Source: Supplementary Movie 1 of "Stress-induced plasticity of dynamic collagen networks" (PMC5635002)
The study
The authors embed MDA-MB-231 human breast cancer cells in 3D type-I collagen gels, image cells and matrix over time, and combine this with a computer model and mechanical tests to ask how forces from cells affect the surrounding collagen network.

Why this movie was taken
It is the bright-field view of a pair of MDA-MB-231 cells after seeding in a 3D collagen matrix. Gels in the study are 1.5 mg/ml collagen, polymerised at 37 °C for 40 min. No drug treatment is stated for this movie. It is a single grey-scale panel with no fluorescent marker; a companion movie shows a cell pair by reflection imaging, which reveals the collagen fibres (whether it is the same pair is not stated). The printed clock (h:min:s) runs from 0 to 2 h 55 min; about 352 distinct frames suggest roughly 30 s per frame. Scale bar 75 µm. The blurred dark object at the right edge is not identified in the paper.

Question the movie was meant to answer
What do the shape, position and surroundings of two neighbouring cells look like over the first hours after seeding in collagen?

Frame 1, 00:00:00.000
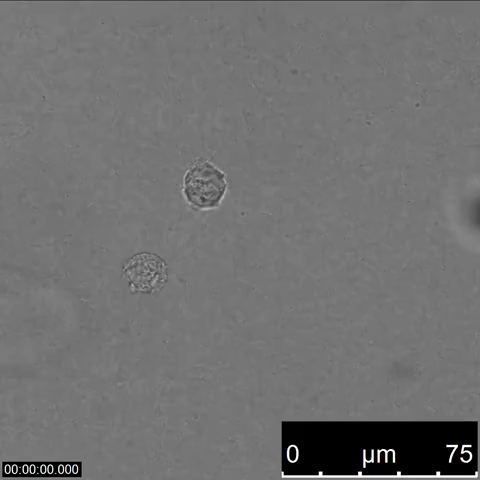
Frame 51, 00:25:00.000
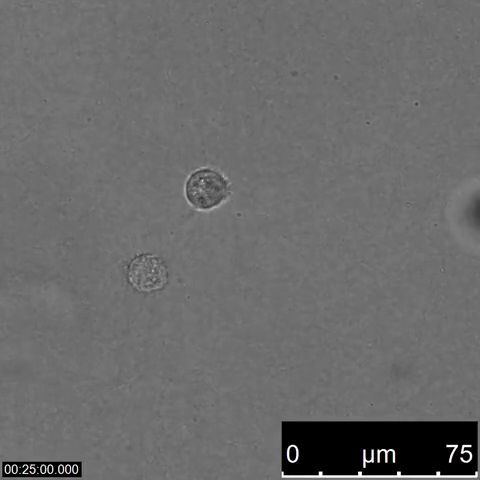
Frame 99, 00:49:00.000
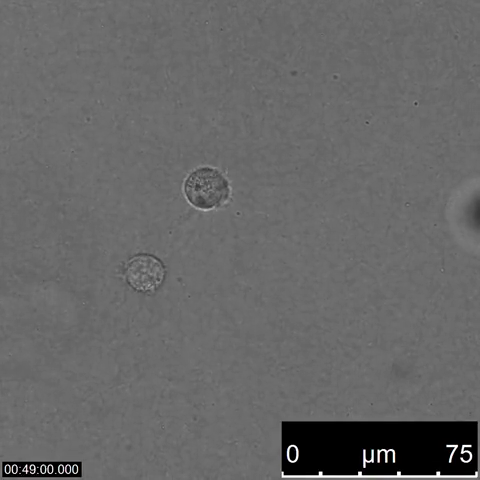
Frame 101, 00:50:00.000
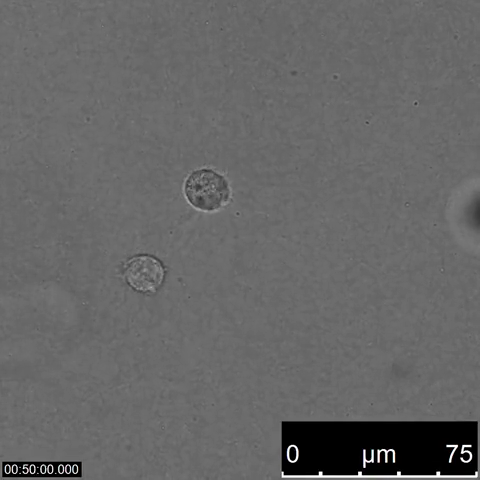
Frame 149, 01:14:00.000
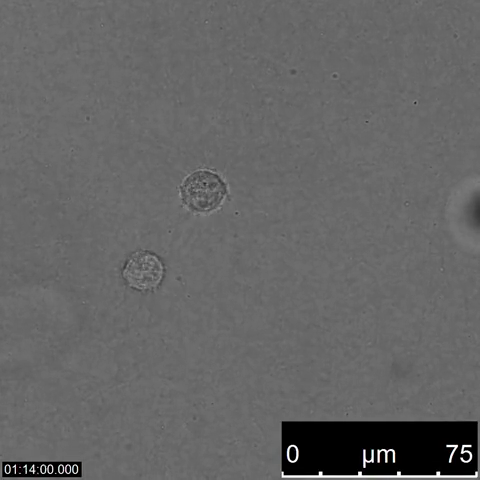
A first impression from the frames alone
A short-lived frill appears to grip the collagen, haul it in, then let go. Seen: a speck about 10 µm from the upper cell jumps nearly 2 µm inward at 13-16 min while the lower frill is fully out. It slides most of the way back by 23 min as the frill withdraws. A nearer speck twitches at the same time and distant specks do not. Known: attached, contractile protrusions can stretch elastic fibres, which recoil on release. Inference: a round, unpolarised cell makes brief, mostly elastic pulls, and this is one load-and-fail adhesion cycle. It is the clearest mechanical event in the movie, and later frills as large do not repeat it. The specks may therefore be linked to the cell only by particular fibres, or early adhesions may differ from later ones.

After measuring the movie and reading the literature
Collagen beside a round cell tugs, then recoils
Once in a three-hour movie, while a still-round cancer cell had a frill out, the collagen on that side moved about 2 µm towards the frill and then mostly went back within about eight minutes.

What cannot be tested comes first: there is one cell pair, no actin, adhesion or myosin marker and no inhibitor. What pulled, and whether anything "let go", is therefore inference.

What is seen is solid. At 11-19 min the upper, still-round cell puts out a frill along its lower margin. Between 13 and 16 min a dark speck about 8 µm from the cell edge moves 1.8 µm towards the frill, and it is about 82% back by 24 min. Tracking noise is about 0.1 µm. The track is the same in two separately compressed passes, and the far field is nearly still. Supplementary Movie 2 turns out to show the same pair and clock in reflection; there the collagen fibres at that spot make the same excursion in the same minutes. It is a second view, not a replicate.

The first reading needs changes. The pull is graded: specks 26 and 35 µm away on that side move about 0.7 µm, so a private link through particular fibres is not needed. The motion points to the frill, not to the cell centre. And the rest of the surroundings was not quiet: fibres at upper right moved about 3 px, largely sideways, a couple of minutes earlier.

The gel moves in while the frill edge moves out, so this is traction. Recoil starts at 17 min with the frill still about 32 px out; the frill withdraws mainly at 19-20 min. That fits failure of grip or simple relaxation.

Evidence against the frill as the puller: only 1 of 3 lower frills moved the speck, although the other two were slightly smaller and one lay further away; and at 31 min fibres left of the cell moved outward. The cortex may have pulled, with the frill coincident. Weaker pulls near the lower cell seen in reflection are not confirmed in bright field.

The source paper plots the first 30 min of matrix motion around what looks like this pair in Fig. 1a, but discusses uniform contraction and irreversible bundles; its stretcher test makes recoil after a short pull expected. I did not view its supplementary figures as images. The nearest paper opened, PMC2764386, already shows protrusion-driven collagen displacement by newly embedded fibroblasts. Left as new is one timed pull and recoil beside a round breast cancer cell.

Verdict: a real, well-measured single event, mechanically ordinary, and a new case of a known kind.

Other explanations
1. Compression or drift: same track in two encodings and in reflection, far field still. <2%.
2. Focus or optical lensing: darkness constant, fibres agree in another optical mode. 2%.
3. The cell cortex or whole body pulls and the frill is only coincident. For: 1 of 3 frills, upper-right fibres moving at 13-14 min, body shift of about 5 px left. Against: body furthest left at 19-20 min, after recoil began, and a similar shift at 28-33 min leaves A still; convergence on the frill. 25%.
4. The lower cell pulls: fibres beside it move about 2 px at 13-15 min and A's leftward motion does not exclude it, but B moves left and down to the frill and motion is largest beside the upper cell. 5%.
5. The frill pushes the gel: opposite sign at A. <3% for this event; the outward motion at 31 min may be a push or a release, not resolved.
6. Fibre slip or breakage accounts for part of the recoil: possible, untested. 10%.

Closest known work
Nearest: PMC2764386 (opened, keyword passages). Fibroblasts rounded at embedding in 3D collagen, phase plus reflection; on-the-spot extension and retraction of protrusions displaces matrix and drives early contraction. Same: early, non-migrating, protrusion-linked traction. Differs: fibroblasts, hours, 15-min steps. Left as new: one timed minute-scale pull-and-recoil beside a round MDA-MB-231 cell; I did not find that in the passages read.
PMC9098560 (opened, passages): round RT112 cells with short extensions make scattered pulls on collagen. Differs: 10-min steps, recoil not timed in the passages read.
PMC6414652 (opened, passages): stretch, adhesion failure and recoil in migrating elongated cells. Differs: rear release, cell translocates.
PMC10400639 (opened, passages): matrix fluctuations between cells as a signal, in fibrin.
PMC5668372 (abstract opening only): platelet filopodia pull fibrin hand over hand.
PMC5635002 (source, opened).

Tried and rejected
Bright-field patch tracking in eight directions was noisy beside the cells; its block map suggested another pull at left, 16-23 min, released by 30 min. Reflection supports it only weakly, so it is not claimed. Speck B's second-pass track jumped onto the cell and was discarded. First drift scan and first whole-movie scan failed technically and were redone. Per-sector frill extent picked up nearby specks; replaced by edge radius from a fixed centre, which still includes some body motion. My earlier wording that other sides stayed still, and that smaller pulls appear around both cells, is withdrawn: the first is contradicted by a check, the second is not confirmed in both modes.

